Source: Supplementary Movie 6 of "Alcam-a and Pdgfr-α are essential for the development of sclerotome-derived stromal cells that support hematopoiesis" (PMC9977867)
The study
The authors image living zebrafish embryos to follow stromal cells of the caudal hematopoietic tissue (CHT), a blood-forming niche in the tail. Their earlier work traced these cells to the ventral part of the tail somites. Here they test the role of candidate molecules, including the receptor Pdgfr-α.

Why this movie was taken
It compares the tail of a Tg(pax3a:eGFP; lmo2:DsRed) embryo injected with control morpholino (left panel) with one injected with a morpholino against pdgfra (right panel). Green is pax3a:eGFP, which marks somite-derived stromal cells; the brightest green cells are mostly of neural crest origin, including pigment cells. Red is lmo2:DsRed, used to show the vessels. Time-lapse confocal imaging started at 38 hours post-fertilisation, one image every 6 min for about 20 h. The clock (h:min:s) starts at zero with the recording. Scale bars are drawn without a stated length.

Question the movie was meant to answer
Does lowering Pdgfr-α change the somite-derived green cells or the vessels of the tail, and if so, how?

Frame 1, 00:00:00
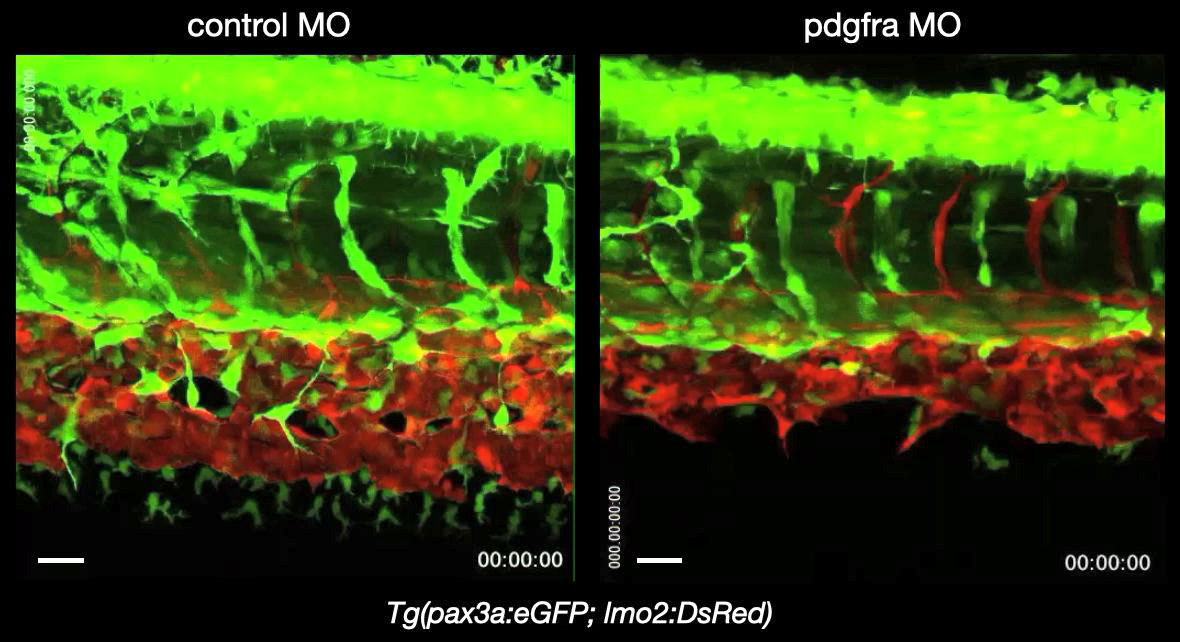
The zebrafish tail is building its temporary blood-forming niche, the CHT. Beneath the notochord and somites, the caudal vein forms a plexus, marked by lmo2:DsRed, where blood stem cells later lodge. The authors' earlier work traced its stromal cells to the ventral somites; such cells leave the somite, move ventrally among the vessels and settle around them, and some continue into the fin fold. Pdgfr-α commonly guides migrating mesenchyme, so the knockdown asks whether these cells need it, and whether the vessels in turn need the cells.

At 38 hpf the two embryos already differ. In the control, moderately pax3a:eGFP-positive cells lie within the plexus, and a row of branched cells has passed beyond it into the ventral fin fold. The plexus is deep, with avascular gaps separating its channels. In the morphant, few such cells are visible in or below the plexus, which is shallower, lacks clear gaps and ends in pointed, probably endothelial, sprouts.

The brightest cells, streaming down from the neural tube region, are mostly neural crest. They too look sparser and reach less far ventrally in the morphant, so general developmental delay, or a crest effect, remains possible. The vessel defect could be secondary to missing stroma.

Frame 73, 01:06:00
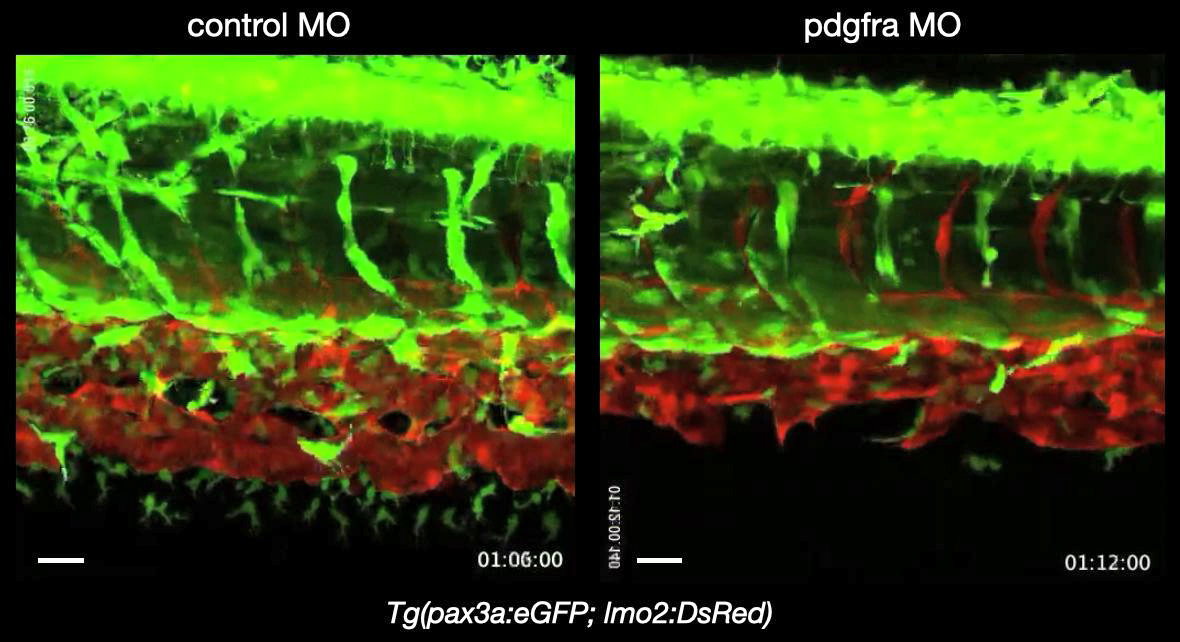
Over this first hour the bright, mostly neural crest cells are the movers, while the stroma and vessels hold their pattern. In the control, the crest cells on the plexus pull in the long processes they had at the start and become compact; one shifts to the plexus's ventral edge. This extending and retracting is typical of crest cells exploring their surroundings, including pigment precursors.

In the morphant, a bright cell creeps along the dorsal plexus and another now lies deeper within it. Crest cells can therefore still migrate without normal Pdgfr-α, which weakens the idea of a general block to cell movement.

The moderately positive fin-fold cells barely advance in the control, and no comparable row appears in the morphant. Its plexus stays shallow: the sprouts change shape but do not extend the vessel bed. One intersegmental vessel gains a rounded swelling, perhaps an endothelial cell preparing to divide, though no division is seen. An hour is too short to distinguish delay from lasting loss.

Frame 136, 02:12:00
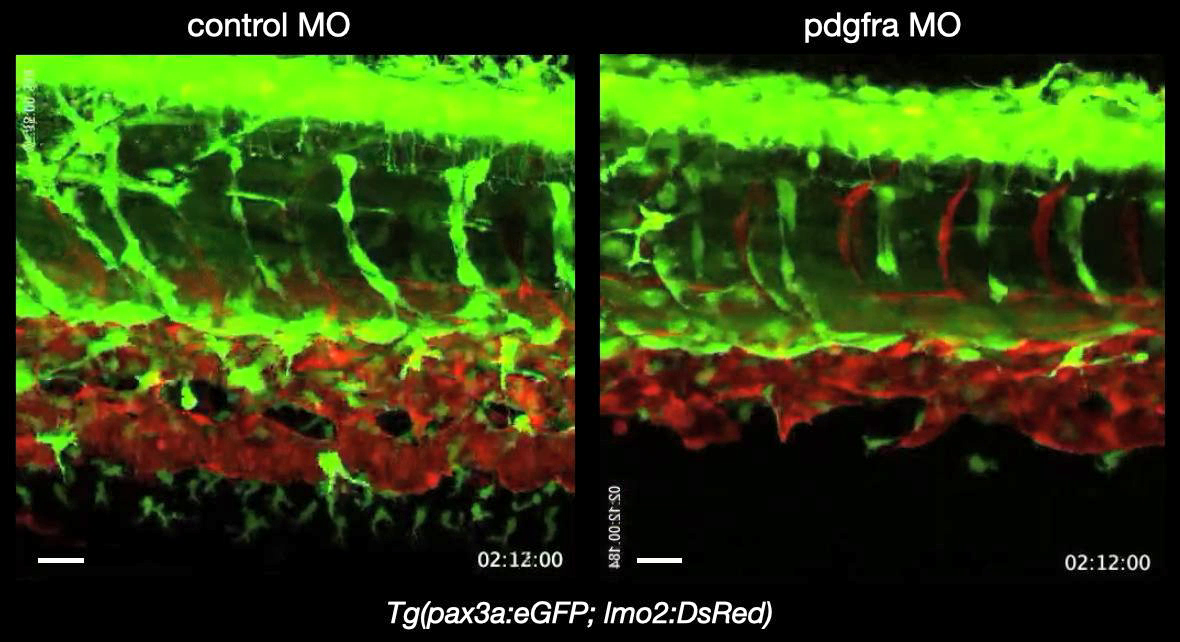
Neural crest cells keep moving ventrally in both embryos, while the somite-derived stroma and the vessels barely change. In the control, one crest stream between the somites thins and lengthens as its leading part slides toward the plexus. A bright cell inside an avascular gap repeatedly changes shape, then rounds up without leaving, and the cell at the plexus's ventral edge, compact at first, puts out fine processes toward the fin fold. This looks like probing of the surroundings, perhaps by pigment precursors.

In the morphant, a small crest cell moves down its intersegmental path and a neighbouring stream also extends ventrally, further evidence against a general block to migration. The cell that had entered the plexus, however, shrinks back toward its dorsal margin, so that entry did not last.

A few weakly positive cells lie at or below the morphant's ventral plexus, so the stromal loss is incomplete. Still, no fin-fold row forms, and the sprouts persist without deepening the plexus. Two hours show no catch-up, but delay is not excluded.

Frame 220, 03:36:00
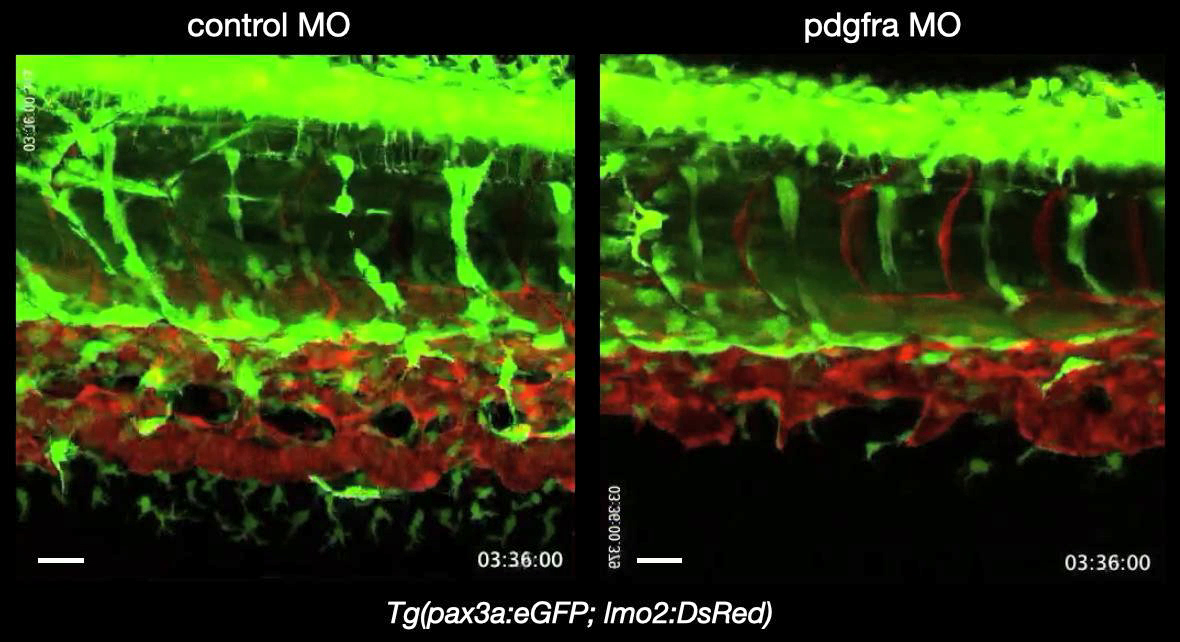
Crest cells in the control use the plexus's avascular spaces and margins as paths, while its stroma and overall vessel bed stay nearly stable. The cell that had rounded up in a gap moves to the gap's edge, stretches along it, then compacts near the deeper venous channel, so the rounding was a pause in migration. The ventral-edge cell, which had been probing toward the fin fold, instead flattens along the plexus border. One crest stream between the somites breaks into separate dorsal and ventral parts, probably as its leading cells advance and lose contact. The gaps widen and round out, to roughly double their combined starting area, so the channels between them are being remodelled.

In the morphant, the bright cell on the dorsal plexus extends, shortens and then reaches ventrally again, so it can still probe. A few weakly positive cells persist below the vessels, without forming a row. One small dark space in the plexus, faintly present from the start, sharpens to more than twice its starting area by about 03:06. It is perhaps an early gap, but the sprouts do not deepen the bed. Partial delay remains possible.

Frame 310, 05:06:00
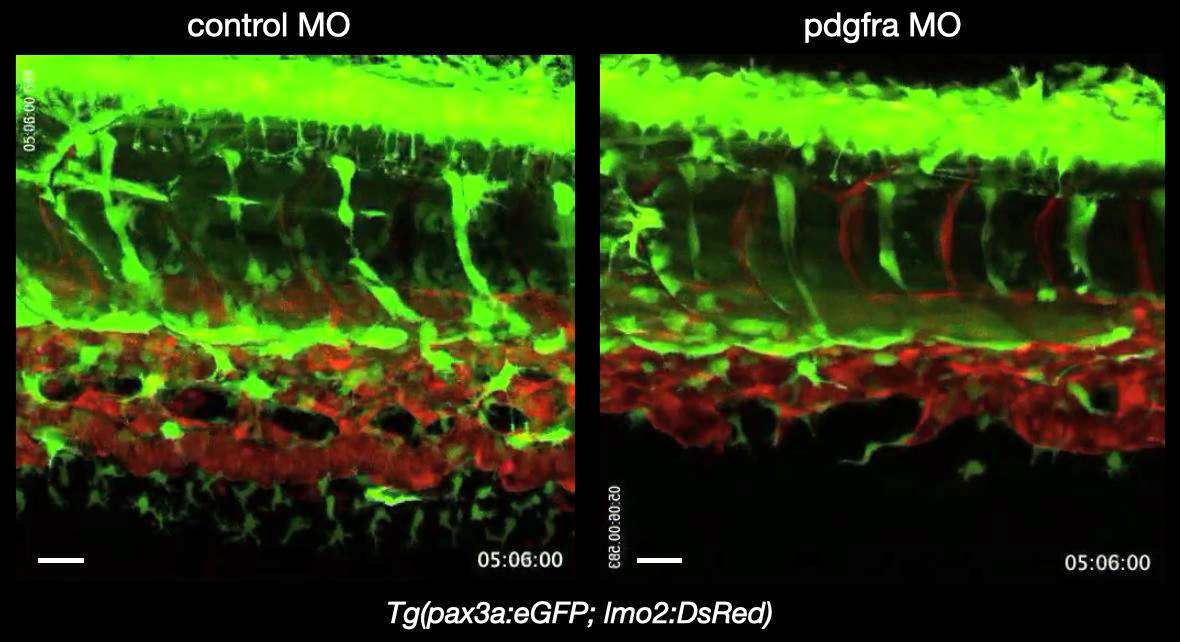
Plexus formation now edges forward in the morphant, where a few pax3a:eGFP-positive cells meet the vessels, but the missing stromal population barely recovers: about four isolated weak cells now lie below the vessels, against one or two at the start. The small dark space persists, supporting an early avascular gap. A moderately positive cell emerges between it and the bright dorsal cell by about 04:20, then stretches along the gap's rim, while the bright cell shrinks to a thin process. Another bright cell emerges into the dorsal plexus and branches. One sprout bends along the ventral side, partly enclosing a space, while a weakly positive cell below stretches toward its tip. This contact could guide or stabilise the vessel, but may be chance. One crest stream between the somites begins to fray, leaving a small bright body at its ventral end. The fin-fold row is still absent, so delay alone looks less likely, though not excluded.

In the control, the crest stream I described as broken reconnects by a thin bridge and then thins again, so that separation was temporary; its leading part advances to the plexus margin. The ventral-edge cell compacts, probes dorsally and toward the fin, then flattens again: exploration without net departure. The fin-fold stroma stays in place.

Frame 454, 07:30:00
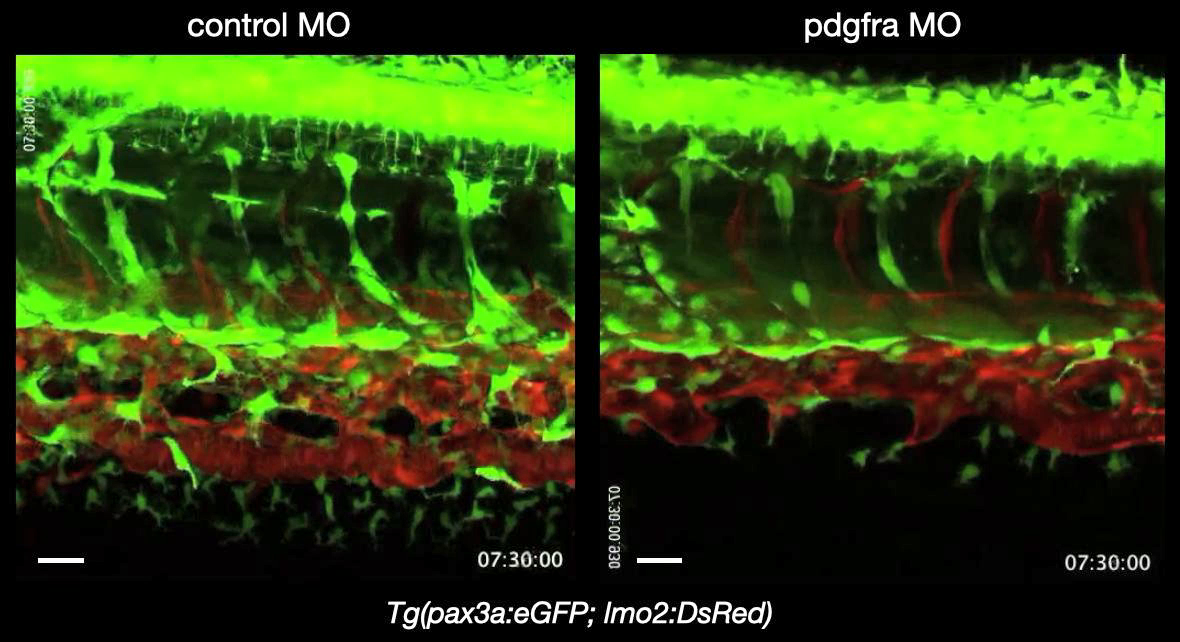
The morphant plexus is remodelling locally without rebuilding the missing stroma. The avascular gap seen earlier widens and is now ringed by lmo2:DsRed-positive vessel; the pax3a:eGFP-positive cell that had stretched along its rim moves round to the opposite side, inside it. This vessel can therefore form a loop when Pdgfr-α is lowered, perhaps supported by that cell. Elsewhere, the sprout contact I noted does not last: the weakly positive cell rounds back from the tip and the space beside it stays open ventrally. Isolated weak cells below the vessels rise to about six, against 20 to 25 in the control, too few to make a fin-fold row.

Crest cells stay mobile in both embryos. In the morphant, the bright cell that had branched in the dorsal plexus reaches the ventral margin by about 06:15, so crest can cross the whole bed with lowered Pdgfr-α. One stream leaves a cell near its ventral end that rounds up by 07:30, perhaps before dividing. Another stream frays into bright specks, possibly cell fragments. In the control, the ventral-edge cell travels about one segment along the vein's border, mostly early, then slows, so "exploration without net departure" no longer holds. Another, compact until now, elongates across the deep vein toward the fin fold. Control stroma and gaps largely persist.

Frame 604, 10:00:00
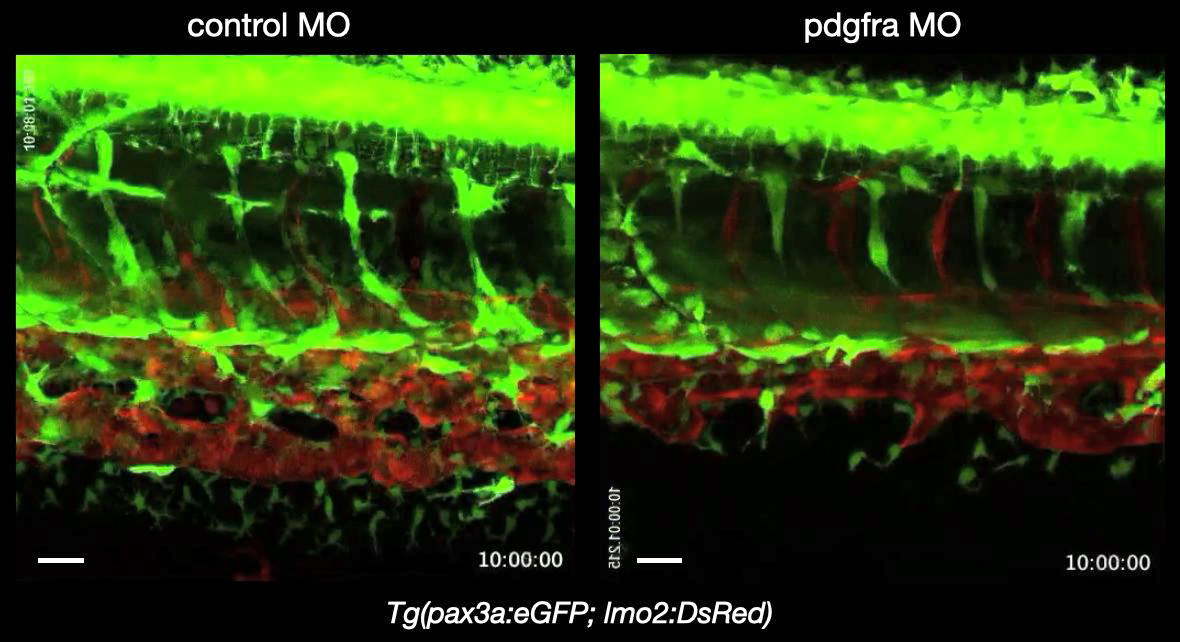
At about 48 hpf, pigment-type crest cells are leaving the control vein while the stroma stays put. The cell flattened on the plexus's ventral border lifts off within the first hour, branches, and then sits among the fin-fold stroma. The cell that had stretched across the deep vein draws down and flattens on that border, so the vein margin probably serves as a staging path to the fin. The fin-fold row and most avascular gaps persist, though the gaps have shrunk somewhat from their peak near 05:00.

In the morphant, the rounded crest cell between the somites divides at about 07:36 and its daughters lengthen along the same path, so crest can still proliferate there. The bright cell that had crossed the plexus slides along its ventral side onto a sprout by about 07:50 and stays there, extending processes. A weakly positive cell again reaches toward a neighbouring sprout tip, so these contacts look intermittent rather than lost. The ringed gap loses its first pax3a:eGFP-positive cell by about 08:18 and reaches its widest after 09:00, so it does not need that cell to stay open over these hours. The bed still does not deepen. After ten hours with only about six or seven isolated weak cells and no fin-fold row, simple delay is increasingly unlikely; a selective stromal defect fits better, with the vessel defect possibly secondary.

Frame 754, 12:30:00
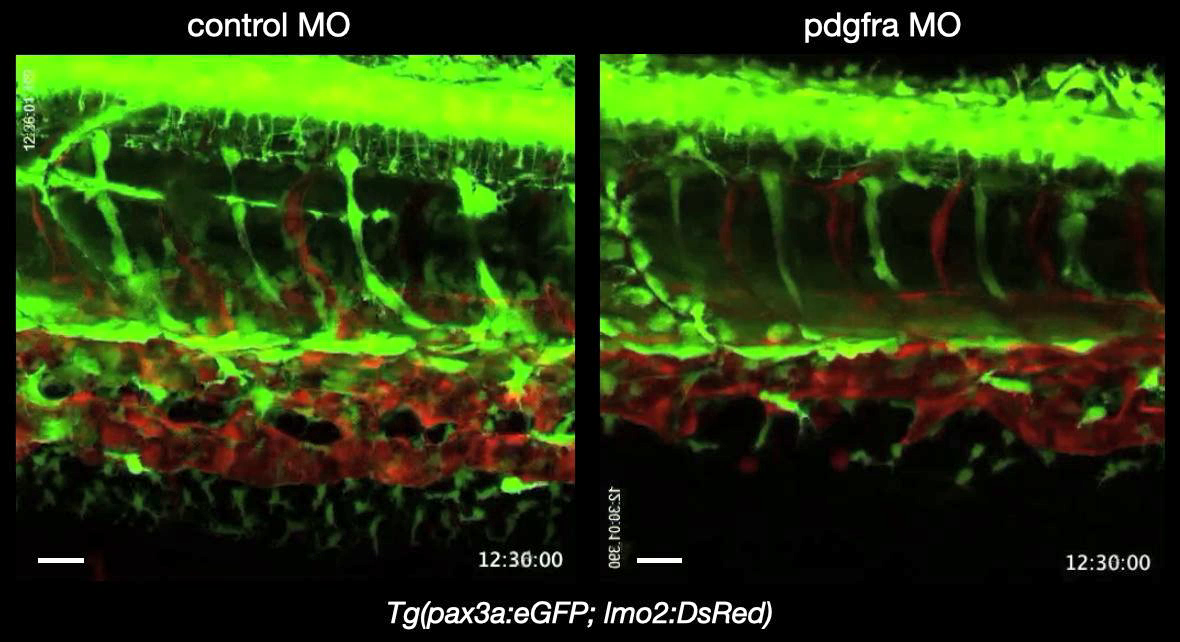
In the control, pigment-type crest cells that have reached the ventral vein and fin fold now stop and compact rather than invade further. The branched cell I described among the fin-fold stroma rounds up within the first hour just below the vein and stays there; the one flattened along the ventral border briefly elongates, then compacts too. A faint strand crosses one avascular gap from about 12:00. It carries pax3a:eGFP rather than lmo2:DsRed, so it is probably a stromal process, not a vessel. The stromal row holds.

In the morphant, a crest cell between the somites rounds up by 10:48 and divides by 10:54 into two daughters in line; they lengthen again and reach further ventrally. A weakly positive cell below the vessels also rounds by about 10:30, splits in two by about 10:54 and separates, so the residual stroma-like cells can divide with lowered Pdgfr-α. The cell beside the sprout swings to lie along the plexus, and another bright cell stretches along the vessels further on. The ringed gap is harder to see because a bright cell enters it from the side by about 10:40, rounds up and partly fills it. Round lmo2:DsRed-positive cells come and go below the plexus, probably wandering blood cells. Motility and division thus persist, yet neither the fin-fold row nor a deeper plexus appears, again favouring a selective stromal defect over simple delay.

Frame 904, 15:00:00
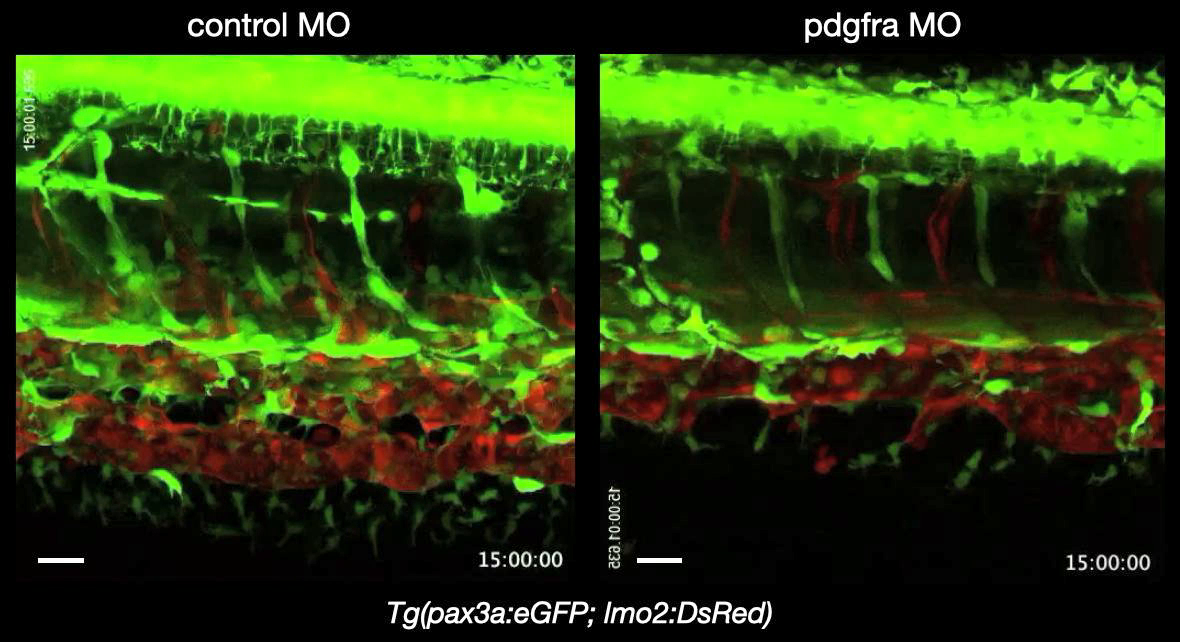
Avascular spaces in the control plexus now hold at roughly 60% of their peak area near 05:00, so the niche remodels internally without changing depth. The strand seen across one gap does not vanish: from about 13:36 several fine pax3a:eGFP-positive processes, apparently from a bright cell at the gap's edge, divide the space, so stromal or crest cells rather than vessel are bridging it. At about 14:54 a rounded lmo2:DsRed-positive profile occupies the same space, probably an endothelial fold or a blood-forming cell. Bright spots appear briefly in intersegmental vessels, possibly passing blood cells. One crest cell on the ventral border drops just beneath it and elongates, while the compact cell further along barely moves. The fin-fold stroma holds.

In the morphant, a crest cell sends a long process from the dorsal margin into the plexus by about 14:12, then withdraws into a branched form. The cell extended beside a sprout retracts too, but another stretches across the plexus. The bright cell in the ringed gap stays, leaving little open space. The bed remains shallow with open spaces between sprouts. A small DsRed-positive cluster lies below it; since similar round cells came and went here earlier, it is more likely wandering blood cells than sprout remnants. About six isolated weak cells persist, without a fin-fold row, so failed stromal supply still fits best.

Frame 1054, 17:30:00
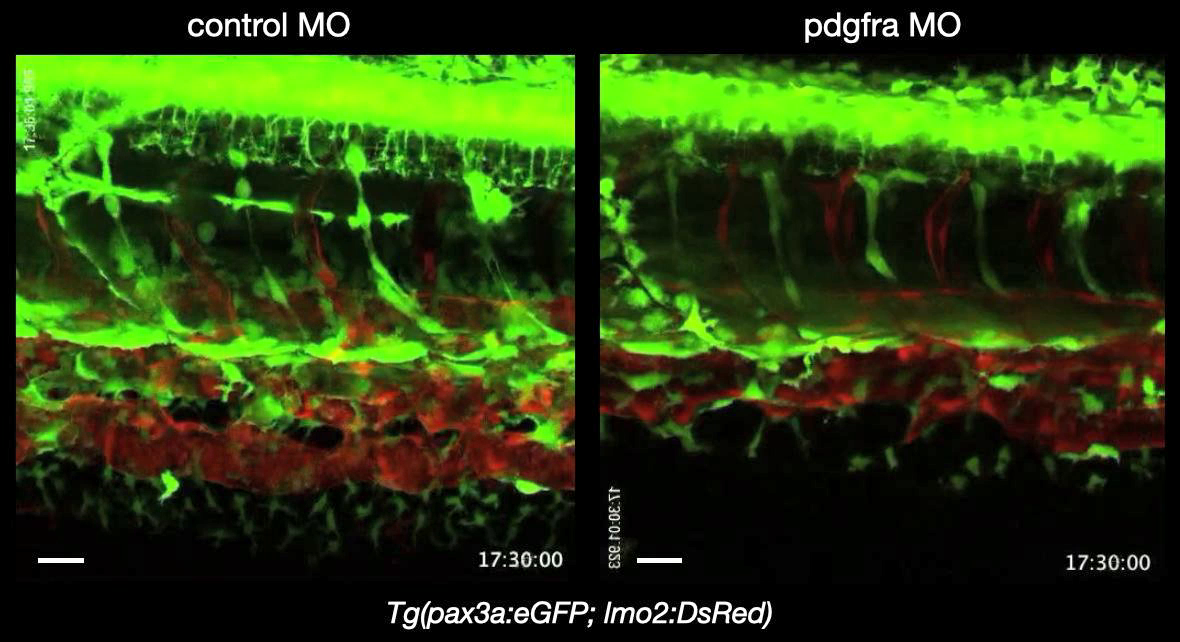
By about 55 hpf the control niche is settling: its stroma and deep vein persist while the avascular gaps become small and flat, to about half their peak area, and fine pax3a:eGFP-positive processes still cross one of them. The rounded lmo2:DsRed-positive profile leaves its gap by about 15:36, which favours a transient blood-forming cell over the endothelial fold I suggested. Another bright, round DsRed-positive cell appears in the plexus at about 16:18 and is gone within half an hour, probably also a blood cell passing or briefly lodging. The elongated crest cell below the vein compacts and branches in place, while its neighbour stays put.

In the morphant, the bright cell stretched across the plexus gives way to two bodies by about 15:54. One rounds up at the ventral border; the other shortens dorsally, joined to it for a time by a thin thread. By 17:12 the ventral one has unrounded and crawls along the border, so crest again reaches this edge with lowered Pdgfr-α. Whether this was a division or two cells parting is unclear. The DsRed-positive cluster below the vessels disappears early, without founding a new channel. Some sprouts look thinner, and a weakly pax3a:eGFP-positive cell spans the edge of an open space, perhaps tethering vessel to matrix. Six or seven scattered weak cells persist, but after 17.5 h neither stromal row nor vessel depth recovers.

